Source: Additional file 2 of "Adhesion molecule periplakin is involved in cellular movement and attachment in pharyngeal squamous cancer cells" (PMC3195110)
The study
The authors use siRNA to lower periplakin (PPL), a plakin-family protein that links the cytoskeleton to cell junctions, in D562 human pharyngeal squamous cancer cells, and test growth, attachment and movement.

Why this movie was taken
It is the PPL siRNA half of a pair; Additional file 1 shows cells given control siRNA. Cells were grown to confluence in glass-bottomed dishes and EDTA (2.5 mM final) was added; the text describes a 1 h incubation at 37°C, meant to gently block adhesion, and then release from EDTA. When EDTA is added or removed is not marked in the frames. Single panel, greyscale transmitted-light view on a laser scanning microscope, with no fluorescent marker described. The caption gives one frame every 5 min for 6 h, but the file holds about 300 frames, more than that would make, so the real time span is uncertain. No clock or scale bar is visible.

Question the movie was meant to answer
How do the shape and attachment of PPL siRNA-treated cells behave over time in this EDTA assay?

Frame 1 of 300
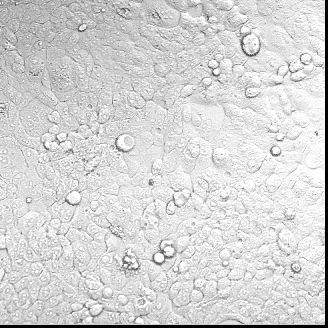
These D562 pharyngeal carcinoma cells form an epithelial sheet held together by two calcium-dependent systems: E-cadherin junctions coupled to actin and desmosomes coupled to keratin filaments. Integrins, which need divalent cations too, anchor the cells to the glass. Periplakin normally helps tie keratin filaments to the cell cortex and junctions, and siRNA should have lowered it here, though nothing in this unlabelled view reports how far. EDTA chelates calcium and magnesium, so it should loosen cadherin contacts and, to a lesser degree, integrin attachment. With neighbours no longer holding them, cells under actomyosin tension would be expected to retract and round, and then to respread once the ions return. The test is how a periplakin-poor sheet bears this.

At the start the sheet is still essentially confluent: most cells are flat and polygonal, with thin borders meeting their neighbours and nuclei and nucleoli visible in many. Cell size varies widely, with some very broad, spread cells among small packed ones, as is common in carcinoma lines. Scattered round, refractile cells, single or clustered, sit on or in the sheet; they could be mitotic, dying or loosely attached, and one frame cannot separate these. General junction loss is not evident, so any EDTA already present has had little visible effect.

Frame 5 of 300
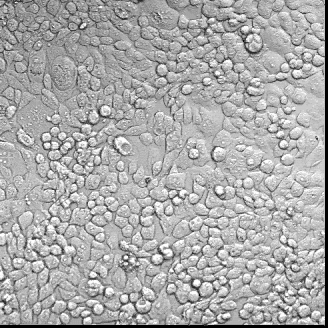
The sheet is now coming apart into individual cells, as expected once EDTA has stripped calcium from the cadherins. With adhesion weakened, cortical actomyosin tension probably goes unopposed, so each cell pulls in its edges and thickens. Flat polygons have become domed or nearly spherical cells, with deepening clefts between them and smooth gaps opening where cells had met. Overall brightness fell after the first frame, which exaggerates the initial step, but rounding keeps spreading from frame to frame afterwards, so the response is real.

It is uneven. Small, packed cells round first and most fully, while several very broad cells stay flat, probably because they have more substrate adhesion. Most cells hold their positions and still touch neighbours, so cell-cell contacts appear to be yielding before anchorage to the glass. EDTA is therefore probably acting already, though its addition is unmarked. In the companion control siRNA movie the sheet also begins to round within its first few frames, so this early loosening is not specific to periplakin loss.

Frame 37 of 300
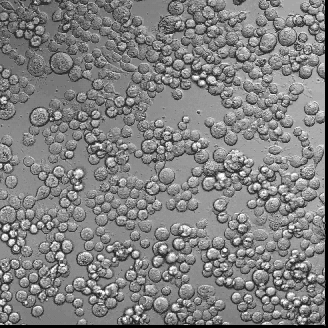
The sheet has lost its epithelial organisation: by about frame 16 nearly every cell had rounded up, and change since then has been slower. The broad cells that first resisted have also given way, becoming large spheres, so their adhesion delayed retraction but did not prevent it. This fits cortical actomyosin drawing cells in as cadherin and integrin attachments weaken. Elongated cells in one dense patch toward the upper left remain the main exception, some with ragged, drawn-out ends.

Once rounded, cells shift and gather into chains and piled, refractile clumps, enlarging the bare glass between them. Some have therefore lost firm anchorage, though many still hold their places. The clumping could reflect residual or re-formed adhesion, or merely drift of loose cells.

Beside the dense patch one cell flattens into a thin, angular sheet by about frame 26, spreads over the glass until about frame 32 and has lost that flat form by about frame 38. This is probably a brief integrin-based respreading that could not be held. EDTA removal is unmarked, and nothing here isolates a periplakin effect.

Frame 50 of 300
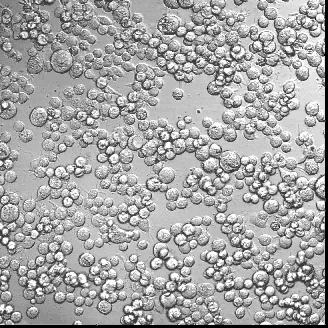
The cells are still contracting and gathering rather than rebuilding a sheet. Most remain spherical, and many of the elongated cells in the dense patch have shortened into ovals or spheres, although a few are still jagged and drawn out at the end. Below the patch, one cell is pulled into a thin tapering bridge between two round neighbours. Near the right edge, a chain of cells linked by stretched bodies has collapsed into a compact group. Fine straight threads extend from several cells onto the bare glass. These are probably retraction fibres, membrane strands left at the last adhesion sites as the cell body pulls in, so some anchorage to the glass persists.

Small groups pull together into tighter, stacked clumps while many single cells and the largest spheres barely move. This selective movement fits tension through remaining tethers or cell-cell contacts better than uniform drift, though loose cells may also be settling together. The few flat or irregular cells have not multiplied, so there is no general respreading. Either EDTA is still acting or recovery is slow.

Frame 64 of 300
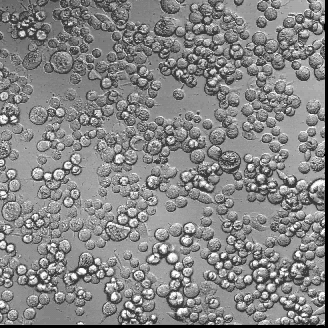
The cells are still rounded and mostly unanchored from one another, but their contacts keep being remodelled, with some breaking as others draw together. A stretched cell body bridging two groups near one edge thins into a spindle, then loses its link, and the groups separate. This is probably contractile tension exceeding a weakened attachment. Nearby, a loose pile settles into a compact, flatter island, whereas another tight clump opens into separate spheres. Such opposite outcomes argue against steady re-formation of cadherin junctions and fit weak, short-lived contacts.

A large irregular cell has pulled in its ragged margin to a smooth, domed outline, so contraction has not ended. Against that, a few cells beside the clumps have become elongated and flatter, including ones that were round earlier, possibly the first local regrip of the glass through integrins. They remain a small minority, and no sheet is re-forming. Whether EDTA is still present, or periplakin loss slows recovery, cannot be read from this movie alone.

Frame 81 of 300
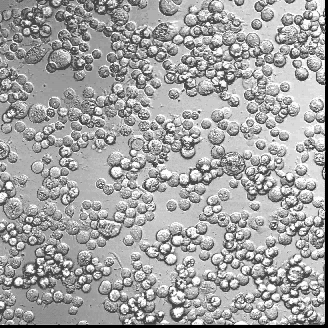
The population remains dissociated and contractile, with anchorage being lost in some cells and possibly regained in a very few. Clumps keep exchanging members: below the centre, a bright, raised clump merges with neighbouring spheres, while a short chain to the left breaks into separate cells. This continues to favour weak, reversible contacts over rebuilt junctions.

Individual cells go opposite ways. An elongated cell below a central clump keeps its spindle shape for most of the interval, then is gone from its place, having probably rounded or detached. One flattened cell has also become smaller and rounder, weakening the case for local regrip. Against that, an oval cell near the upper left stretches into a pointed, flatter shape and holds it, as partial reattachment through integrins would produce, though pulling on surviving attachments could do the same. A very large cell slides out of view, so size does not guarantee anchorage.

No sheet is recovering, and the brighter illumination should not be read as respreading.

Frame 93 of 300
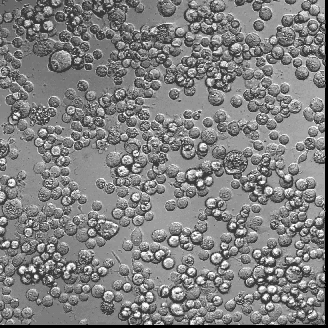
The cells remain dissociated, and a few now show violent cortical activity. A large, smooth-edged sphere left of centre breaks into a grape-like cluster of protrusions at about frame 89. This is membrane blebbing, in which contractile pressure pushes membrane off a weakened cortex. It could be early apoptosis after lost anchorage, but blebbing can be reversible and no death marker is present. A coarse-surfaced giant near the centre and a small knobbly cell near the bottom may be in a similar state.

At the upper left, a small cell pressed against a giant's flank comes to lie within the giant's outline by about frame 93. It may be overlapping, sunk into a dent or partly engulfed; one focal plane cannot tell.

Contacts are still exchanged: below and right of centre, part of a cluster moves up and bridges to a small group, while a nearby pair of spheres barely shifts. Such selective movement again favours adhesion or tethers over bulk flow.

The pointed upper-left cell has become rounder and shifted, weakening the case for reattachment. A few teardrop cells, one drawn out toward a neighbour near the right edge, look stretched by residual attachments rather than spreading.

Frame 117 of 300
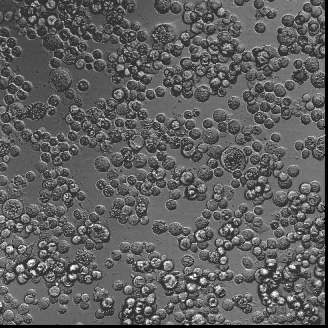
The cells remain dissociated, but signs of cortical distress are spreading while a few cells may be regaining grip. The blebbing cell left of centre is still heavily knobbed, though more compact, and similar rough-surfaced cells now stand out near the upper right and below centre. The giant near the centre has a smooth rim around a coarse interior, perhaps membrane lifting from a contracted core. Such persistence makes brief, reversible blebbing less likely for these cells and fits injury or early death, although no marker tests this.

In the lower right, a round cell becomes lens-shaped with pointed ends and holds that form, while nearby a thin, flat triangular sheet appears. Both could reflect integrin-based respreading, but they are isolated. Elsewhere, the teardrop cells below centre and near the right edge are no longer evident, suggesting lost tethers. A stacked clump left of centre opens into separate spheres as others tighten, so contacts still look weak and reversible, with no sheet re-forming.

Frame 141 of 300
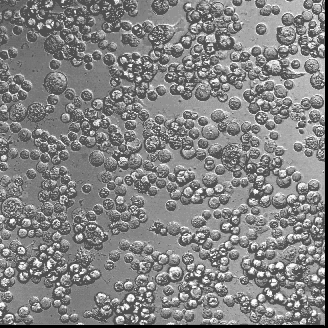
A few cells are starting to grip the glass again, while the population stays rounded and dissociated. A giant cell at the top centre, rounded with only a slim clear margin at first, pushes a thin fan onto bare glass by about frames 121 to 129. The fan then narrows to a stalk with a flared tip, and the body is drawn into a teardrop behind it. Outward advance fits an actin-driven lamellipodium, and the narrowing fits retraction onto a tip still held by integrins, though nothing here labels adhesions.

At the upper right, the rough, spiky cell that had looked injured sends thin strands along the glass from about frame 125 and becomes a tapered, flattened cell by frames 133 to 141. Its cortical disturbance was therefore not terminal, and blebbing or spiking can precede renewed grip in these cells. The blebbing cell left of centre has also regained an even, round outline, although its interior is still coarse.

The central giant keeps its outline, but a pale pocket opens on one side by the last frame. A small knobbly cell below centre looks smaller and more ragged. In the lower right, thin, flat cells persist, while the stacked clump loosens into separate spheres, so regrip is not yet accompanied by stable junctions.

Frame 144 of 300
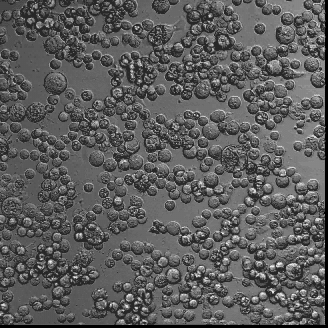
The cells stay rounded and dissociated over these three steps, with the few that had begun to grip the glass keeping their hold. The giant at the top centre still has its flared, thin margin over bare glass, and the tapered cell near the upper right keeps its pointed extension. That persistence fits attached margins better than a momentary protrusion, but neither cell visibly spreads further, so active integrin-based spreading and a static residual tether remain hard to separate. Thin, flat cells also persist among the spheres in the lower right.

The central giant shows a pale, clear pocket between its coarse body and the smooth rim on one side, where granular contents had reached the edge. A large bleb lifting from the cortex, a fluid vacuole or a neighbour lying against the cell could each look like this, and none shows that the cell is dying. In the lower left, clumped cells shift only slightly and the ragged cell beside them stays ragged. Their reduced brightness follows the dimmer illumination, not flattening. No epithelial sheet is re-forming.

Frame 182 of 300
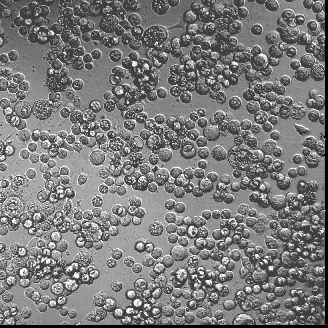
The cells remain dissociated, and the few regrips do not progress to stable spreading. The giant at the top centre rounds its body while its fan narrows to a thin, branched strand reaching toward the neighbouring cluster, as retraction onto residual attachments would produce. The tapered upper-right cell loses its tail by about frame 163.

Some cells still change shape on their own. An isolated sphere left of centre becomes pointed by frame 163, then shortens into an oval while shifting by nearly one cell diameter; with no neighbour pulling on it, brief cortical polarisation or weak integrin grip is plausible. Near the right edge, small dark pieces lying apart at first lengthen and draw together, forming a spindle by about frame 172 and a single wedge by frame 182. They may be parts of one overstretched, beaded cell pulling back together, or fragments that adhere.

The clear pocket in the central giant widens to a broad crescent by about frame 171. By frame 176 a smooth dome sits outside the rim there instead. Meanwhile a smooth giant at the upper left roughens abruptly at frame 163, then becomes a dark, knobbly mass, suggesting cortical failure or injury, though no marker tests this. The lower right packs more densely, still without flat junctions.

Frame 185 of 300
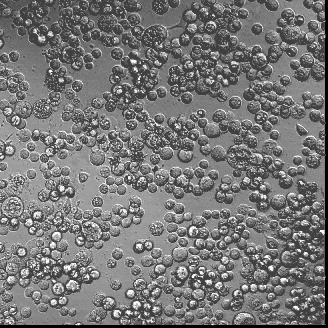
The cells remain rounded and dissociated, with individual cortices still changing shape but no spreading taking hold. The isolated cell left of centre goes from an oval to a blunt triangle over these steps while barely moving. With no neighbour touching it, this supports its own cortical activity, perhaps with a few points of integrin grip. The spindle-shaped cell near the right edge goes the other way, shortening into a wedge by the last frame, so its elongation was not progressive spreading.

The giant at the top centre keeps its thin strand to the neighbouring cluster, consistent with a lasting tether. Two spiky cells near the centre also hold their form, so their projections are not fleeting blebs; they could be retraction fibres or a shrunken, injured cortex. Stacked cells shift slightly, which again suggests weak contacts rather than rebuilt junctions.

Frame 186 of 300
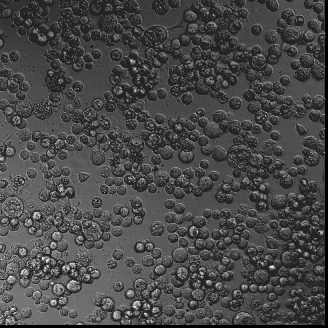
The cells remain rounded and dissociated, and over this single step only their surfaces and loose contacts visibly change. The isolated cell left of centre sharpens from a blunt to a clearer triangle while staying in place. Corners held with no neighbour pulling on them fit contraction between a few points of integrin grip, but the cell gains no broad, thin margin, so this is not yet spreading.

Several rough cells look smoother: a spiky single cell in the lower left becomes nearly round, and the knobbly edge of a large bright cell below the nearby clump evens out. Their cortex may be pulling projections back in, which would argue against irreversible injury in these cells, although dimmer illumination and a possible focus shift could hide fine spikes. The top-centre giant keeps its strand and the right-edge wedge keeps its shape. Clumped cells only jostle, with no flat junctions forming.

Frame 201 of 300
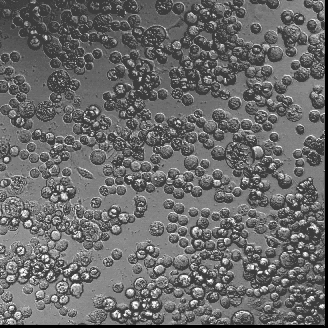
The cells remain rounded and dissociated, but one isolated cell has polarised. The triangular cell left of centre lengthens into a slender spindle by about frame 196 and holds that form. With no neighbour pulling on it, this fits cytoskeletal polarisation between two points of integrin grip, and is the clearest sign yet of a single cell regaining hold, although it has no broad margin. The right-edge wedge does the opposite, rounding into a small sphere, so grip is not being regained generally.

The dark, knobbly mass at the upper left now has a larger, round outline with a coarse interior, so my earlier suggestion of cortical failure or death there was too firm. Beside the central giant, a smooth cell or large bleb becomes a sharply bounded half-dome pressed against it; the two origins cannot be separated.

At the right, loose cells pack into a knobbly clump, while the top-centre giant keeps its strand. Contacts still rearrange without forming a flat sheet.

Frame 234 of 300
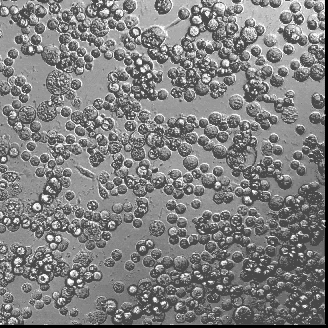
The cells remain rounded and dissociated, but grip on the glass is now more convincing in one small area. The isolated spindle cell left of centre keeps its shape, about two round-cell diameters long, and by about frame 223 a second spindle-shaped cell lies just below it and persists. Two neighbouring cells holding this form fit local integrin attachment with cytoskeletal polarisation, although neither shows a broad margin. Recovery is still not general: an elongated cell in the lower right is no longer evident after about frame 217.

The top-centre giant's strand becomes straight and well defined, ending at a single round cell, as a tether under tension would. The half-dome pressed against the central giant slides along its rim and stands clear as a smooth, elongated body by about frames 223 to 227, which favours a neighbouring cell or detached vesicle over a bleb. Inside the rim a clear crescent, seen again from about frame 206, swells into a broad, thin-walled blister by frames 231 to 234. A fluid bleb or vacuole would fit, without showing death.

At the right, a knobbly projection pulls into its clump, and nearby cells gather more tightly. Their contacts still do not flatten into a sheet, and the darker lower right reflects illumination.

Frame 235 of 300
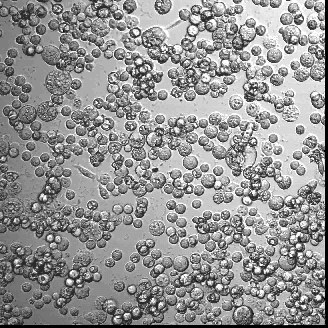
The cells stay rounded and dissociated, with no clear change in attachment over this single step. The light is much brighter, so the apparent paling and thinning of cells, especially at the right, should not be read as flattening or respreading. Under it, the crowded lower right resolves into many separate or stacked spheres, so these cells have packed together without visibly rebuilding flat epithelial junctions.

The central giant keeps its blister, whose smooth, pale interior contrasts with the coarse, granular cell body beside it. That fits a fluid-rich bleb largely free of organelles, although a separate swollen cell pressed against it is not excluded. Its persistence shows it was not a one-frame protrusion, but does not establish death.

The two elongated cells left of centre remain in place, as does the top-centre giant's strand to its round neighbour, so these few attachments are holding without spreading.

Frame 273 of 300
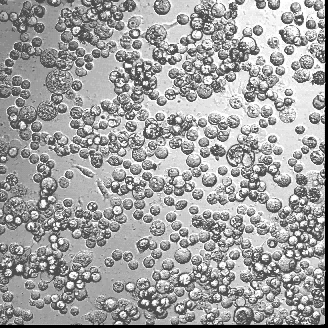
The cells remain rounded and dissociated, but grip strengthens slightly in the pair left of centre. The lower cell lengthens from a teardrop into a slender spindle, while the upper one keeps its shape. This supports cytoskeletal polarisation between integrin attachments, although neither builds a broad margin and the surrounding spheres do not follow.

The cortex is still unstable elsewhere. A smooth sphere beside the central giant turns dark and knobbly by frame 267 and stays so, consistent with blebbing or early injury. The giant's blister no longer bulges: by the end, a rounder outline encloses clear, partitioned compartments, so internal vacuoles or engulfed or tightly pressed cells are now alternatives to my simple bleb reading.

The top-centre giant's tethered neighbour separates from its cluster as the strand shortens, so that link outlasted the cluster contacts. Other cells pile tightly at the upper right. Fine rays beside a cell below that clump in the last frame could be retraction fibres, but brighter light may have revealed them. No sheet re-forms.

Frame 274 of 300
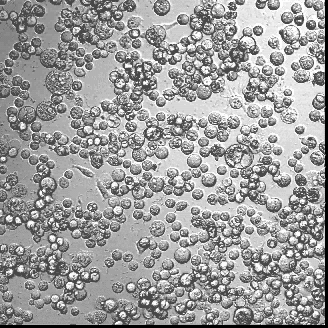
The central giant's outline smooths again over this step, while attachment across the rest of the population barely changes. One step ago a slight notch marked where its coarse body met the clear oval compartment; now one nearly circular outline surrounds both. The same rounded outline was already there at about frames 270 to 272, so the notch was a brief fluctuation rather than the last stage of a closure. Cortical tension across a shared surface would keep it round, and this weakens my bleb reading further. A large fluid vacuole, or a neighbour being engulfed, now fits better. Carcinoma cells that lose their anchorage are known to enter one another (entosis), but that usually needs cadherin contact, which EDTA should weaken, and overlapping cells are still possible. The dark, knobbly cell beside it stays rough, so its cortical change was not fleeting.

Both spindle cells keep their shape, and the top-centre strand holds. The fine rays below the upper-right clump persist, which supports real retraction fibres or similar adherent processes. Clumped cells only jostle, without rebuilding flat junctions.

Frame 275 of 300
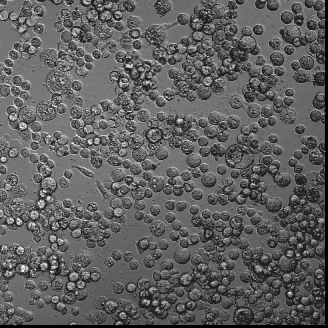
The cells remain rounded and dissociated, and the clearest change is cortical: the big sphere just above the top-centre giant alters its surface within this single step. Its interior pattern is largely replaced between the two frames and looks more granular, while its neighbours keep theirs. Early blebbing would do this, as contractile pressure pushes membrane off the cortex, although the sphere could also have rolled, and one frame cannot separate reversible blebbing from injury. The giant below it looks harsher in the dimmer light, but its granular pattern is essentially unchanged, so it should not be read as blebbing. It still keeps its strand to the round neighbour.

Near the left edge, a pale, thin-walled sphere is now easier to see, although a faint outline was already there; it could be a large fluid-filled bleb or a swollen, emptied cell.

Both spindle cells keep their shape, and the central giant keeps its clear compartment. Small spheres only jostle, with no respreading and no flat junctions.

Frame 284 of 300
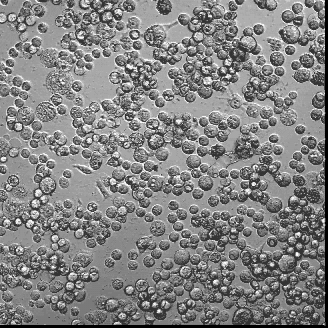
The central giant loses its swollen form abruptly, the clearest single-cell event of this interval. It keeps its smooth rim and clear compartment until about frame 279, crumples by frame 281, and by frame 284 is a compact, dark, knobbly core with a thin, ragged veil on the glass beside it. Rupture or rapid emptying of a fluid-filled blister or vacuole would explain this speed, with slack membrane collapsing onto the glass. Rapid spreading of a thin, attached lamella is the main alternative, but the shrunken, rough core makes it less likely. The rounded outline was therefore not a stable state.

The top-centre giant keeps its strand and shows no lasting surface change. The sphere above it grows steadily rougher up to the last frame, which fits continuing cortical disturbance better than a single roll. A small upper-right cell becomes ragged by frame 279. Both spindle cells persist, but the surrounding spheres neither respread nor rebuild a sheet.

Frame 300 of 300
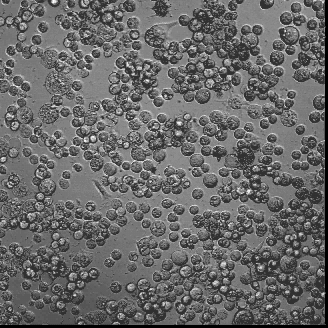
The sheet ends the movie dissociated, with grip and cortical shape still changing cell by cell. The upper spindle cell left of centre has rounded into a small sphere by the last frame while its lower partner stays elongated, so even the most convincing local grip was reversible.

The top-centre giant goes the other way: its strand broadens into a thin fan and its body is drawn into a teardrop, as integrin-anchored respreading or tension on a lasting tether would produce. The sphere above it bristles with spikes from about frame 292, perhaps retraction fibres exposed as its body shrinks.

The central giant withdraws most of its thin veil by frame 289, so my terminal rupture reading was too firm; contractile retraction fits at least as well. A pale sphere beside its rough core by about frame 293 persists, and could be a new bleb, resealed membrane or a neighbouring cell.

No epithelial sheet recovers. In the companion control siRNA movie, many cells flatten again between the clumps well before its end, so the missing respreading here is consistent with an effect of periplakin loss, but unmarked EDTA release and one field per condition leave that unproven.

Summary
D562 cells form a sheet through calcium-dependent cadherin and desmosomal junctions and grip the glass through integrins, which also need divalent cations (cell adhesion is seriously compromised without them, PMC4094514). EDTA should weaken both, leaving actomyosin tension to pull each cell into a sphere; tension was not measured here.

The sheet is nearly confluent at frame 1, separating by frame 5 and almost entirely rounded by about frame 16. Broad cells resist longer but have rounded by frame 37. Afterwards most cells stay spherical, exchanging loose contacts and gathering into clumps. Anchorage weakens unevenly: many cells hold their places, and some keep thin tethers. Single cells regrip only locally and usually briefly: one flattens around frames 26 to 32, a top-centre giant spreads a fan around frames 121 to 129, a rough cell becomes tapered by about frame 133, and two spindles form left of centre by frame 223, of which one remains at frame 300. Blebbing and roughening come and go. No flat sheet returns.

Real times are uncertain: 5 min per frame would make this about 25 h, whereas 6 h spread over 300 frames would make frame 16 about 20 min.

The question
The movie answers this largely in shape and only indirectly in attachment. This PPL siRNA-treated sheet loses cell-cell organisation and rounds early (frames 1 to 37), then stays rounded without general respreading or junction rebuilding (frames 81, 182, 235 and 300). Persistent positions, retraction fibres, the top-centre strand and a few spindle cells suggest residual or locally regained grip, while shifting clumps suggest firm anchorage is lost in others.

The companion control siRNA movie (262 frames) starts alike: its sheet is rounded by about frame 16. It then diverges. Flat cells appear between the clumps by about frame 60, cover much of the open glass by frame 90 and remain to the end, although many rounded, piled cells persist there too. The visible difference is therefore in respreading after rounding, not in whether the sheet rounds. That is consistent with periplakin supporting reattachment, but knockdown is not reported in these frames, EDTA addition and release are unmarked in both, frame numbers may not match in real time, and each condition is one field.

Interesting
1. Broad cells round later than small, packed ones (frames 5 to 37). Larger adhesive area or different cortical tension could delay retraction. I am fairly confident of the delay, not its cause. Paxillin imaging and traction force microscopy, with periplakin stained per cell, would test it.

2. PPL siRNA cells can polarise or spread singly, without a neighbour pulling, but seldom keep it, whereas control cells flatten widely. Unstable integrin grip or poor cytoskeletal coupling could explain this. Confidence is moderate; labelled adhesions and actin, a defined EDTA washout in both conditions, and re-expressed periplakin would test it.

3. Rough, blebbing cells are not all dying: the spiky upper-right cell becomes a tapered, attached one (frames 113 to 141), and a blebbing cell left of centre rounds again. The central giant opens a clear pocket by frame 141, loses it by about 176, regains it from about 206 and collapses around frame 281. Blebbing, vacuoles or cell engulfment could explain this. The changes are clear, their identity is not. Membrane and cytosol dyes with z-stacks, propidium iodide and annexin V, plus a myosin inhibitor, would separate these from each other and from death.

